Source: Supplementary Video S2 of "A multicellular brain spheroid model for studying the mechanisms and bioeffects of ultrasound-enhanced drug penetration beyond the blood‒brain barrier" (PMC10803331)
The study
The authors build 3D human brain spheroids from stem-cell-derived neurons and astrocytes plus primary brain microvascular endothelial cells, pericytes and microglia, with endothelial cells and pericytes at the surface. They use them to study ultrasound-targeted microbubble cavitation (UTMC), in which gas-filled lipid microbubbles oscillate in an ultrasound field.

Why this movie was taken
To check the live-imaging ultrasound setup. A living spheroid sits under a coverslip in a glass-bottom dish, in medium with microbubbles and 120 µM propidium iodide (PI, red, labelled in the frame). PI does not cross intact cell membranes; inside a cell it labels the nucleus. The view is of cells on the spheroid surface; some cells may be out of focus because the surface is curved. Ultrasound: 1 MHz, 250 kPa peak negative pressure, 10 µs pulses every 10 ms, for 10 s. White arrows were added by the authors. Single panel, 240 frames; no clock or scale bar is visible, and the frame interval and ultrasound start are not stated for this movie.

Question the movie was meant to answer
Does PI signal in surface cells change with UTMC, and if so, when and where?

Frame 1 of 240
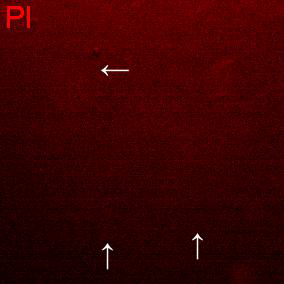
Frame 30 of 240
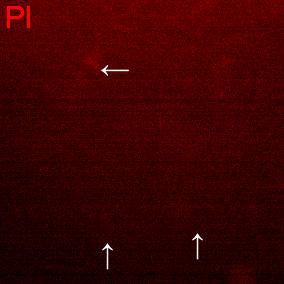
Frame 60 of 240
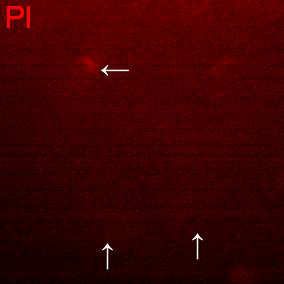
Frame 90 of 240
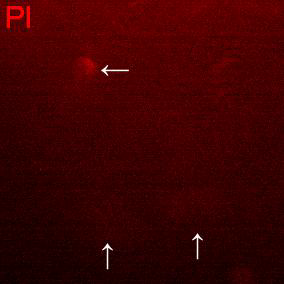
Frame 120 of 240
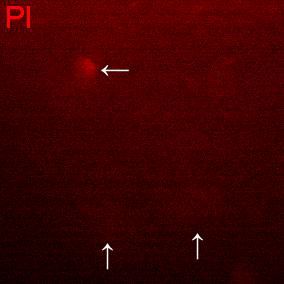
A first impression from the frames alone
A dark spot vanishes a few frames before PI first stains the adjoining cell. Seen: a small dark spot with a slightly brighter flank sits beside the future staining site in frames 1 and 7 and is absent at frame 14. My frame-by-frame notes put its last appearance at frame 9 and the first PI at about frames 13-14. By frame 21 PI lies against the place the spot occupied. Known: microbubbles exclude dye and can open the membrane they touch. Inference: a single bubble was destroyed or displaced and opened this cell. The short lag would be the time needed for bound PI to rise above the haze. The spot is not identified as a bubble, and ultrasound start is unmarked.

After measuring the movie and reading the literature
Bubble-like spot vanishes where dye enters cell
Two small dark spots, probably gas microbubbles, vanish early in this ultrasound movie; beside one of them a dye that enters only damaged cells seeps into the neighbouring cell from that side, while beside the other, fainter one no cell stains detectably.

Bubbles open cells mainly where they lie close to them. The claim here needs four tests: that the spot is real, that dye entry starts beside it, that entry follows its loss, and that spots without uptake (or uptake without spots) are rare. The first two pass; the third is unresolved; the fourth goes against a general claim. Ultrasound timing, bubble identity and controls cannot be tested.

The main spot is real: dark, with a bright flank, stationary through frames 1-9 and gone at frame 10, without frame duplication, landmark shift or a displaced copy. A second, much fainter spot with the same polarity, missed by the first reader, sits near (239,211). It fades over frames 7-10 and exceeds all 23 later control blocks. Two such objects lost by frame 10 make bubbles more likely, and suggest their loss marks ultrasound onset.

Staining follows beside 1 of 2 spots. At the main spot PI is detectable 9 px away at frames 12-13 (z=4.2), with no rise in frames 6-9 (z=0.5); fitted start 8.5-11, intervals 6.5-12, so order and lag are not resolved. The early stain is offset toward the spot, 11 degrees off its direction in frames 21-30 (CI 4 to 18; wider earlier), and then spreads away from it. At the second spot no significant gain is found. It is faint and perhaps out of focus, so it may not have touched a cell.

Also against: 2 of 3 arrowed cells stain without a visible spot. They are blurred, first detected later (frames about 26 and 41), but their true onset could be as early as the upper cell's.

The best reading is that one surface microbubble opened its neighbouring cell (about 70%). The chief rival is that both merely mark ultrasound onset, and something unseen opened the cell (about 20%); one-sided entry argues against this. Destroyed and displaced bubbles cannot be told apart.

The paper reports PI entry in Video S2, but its text, Figs 1-5, supplementary text and Fig. S2 do not describe or plot the spots or one-sided entry. S1, S3 and S4 cannot serve as repeats. The phenomenon is known: in HeLa cells PI starts right beside the microbubble at ultrasound onset and only cells with adjacent bubbles respond (PMC5832802). What remains new is a single incidental example on a 3D brain spheroid, with the bubble visible as a hole in the dye. Interest is low.

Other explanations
1. Bubble present but not the cause: ultrasound starts, bubbles vanish, and another unseen bubble or general stress opens the cell (about 20%). For: both spots are gone by frame 10, one without uptake; two arrowed cells stain without a visible spot; their start cannot be shown to be later (hinge fits 2-3, intervals to 17-18; z 2.7 and 2.1 in frames 17-22, 13-px discs). Against: uptake is on the spot-facing side.
2. Debris or another particle moved away (about 8%). For: identity unproven. Against: two objects with the same polarity lost at about the same time; bubbles known present; main spot fixed for nine frames.
3. Compression, detector, focus or splice artefact for the main spot (under 2%). Against: nine frames with different block noise, no duplicate frames (minimum difference 4.9), no landmark shift. For the faint second spot compression noise is larger, but the averaged depth exceeds all 23 later blocks.
4. Spot masked an already stained cell (under 2%): site is 9 px away, flat in frames 1-9, then grows throughout the movie.
5. PI entry began before the spot vanished: not excluded (intervals from 6.5), but no rise is measurable in frames 6-9 (z=0.5).

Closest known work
Nearest: PMC5832802 (opened). HeLa cells: only a cell with an adjacent bubble responds, and PI 'originates from the immediate vicinity of the microbubble at the onset time of the ultrasound exposure' and spreads through it over 180 s. Same: bubble position predicts where PI starts. Differs: flat HeLa culture with the bubble imaged on purpose. Left as new: one incidental example on a 3D human brain spheroid at 250 kPa, with the bubble seen as a hole in the dye.
PMC10521752 (review, opened): single-site sonoporation by bubble collapse; PI uptake with bubbles closer than one diameter depends on bubble size and number. This fits one bubble opening its cell and a more distant bubble doing nothing.
PMC12111609 (opened): single-cell PI and ATP release after UTMC; no bubble-to-entry position in the passages read.
PMC7589565, PMC12663178 (abstracts only): single tethered bubble loading; uptake falling with distance in E. coli.
Helfield 2016 and Fan 2012 could not be opened under the ids tried and are not used.

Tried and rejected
Withdrawn: my earlier statement that the arrowed upper cell is demonstrably the first to start. It is first detected, but lower cells' onset intervals overlap it. Withdrawn: 'only one dark spot'; a second, fainter one exists.
Straight-line onset (4.5-7) rejected because the rise is curved and some regions touch the dark skirt, but it is reported as adverse. Early-gain peak at 6.4 px lies at the edge of the excluded spot disc; not used. A site count in a check mostly masked the stained nucleus, so it is no proximity test; it did flag the second spot's recovery. Candidate (93,64) in a check is the brightening cell, not a spot. A faint bright patch about 16 px from the second spot was tested as uptake and already existed in frames 1-9 (3-5 units, later 4-6). Later deep minima by the nucleus are filter undershoot. S3/S4 step events are fluorescent objects, not spots.

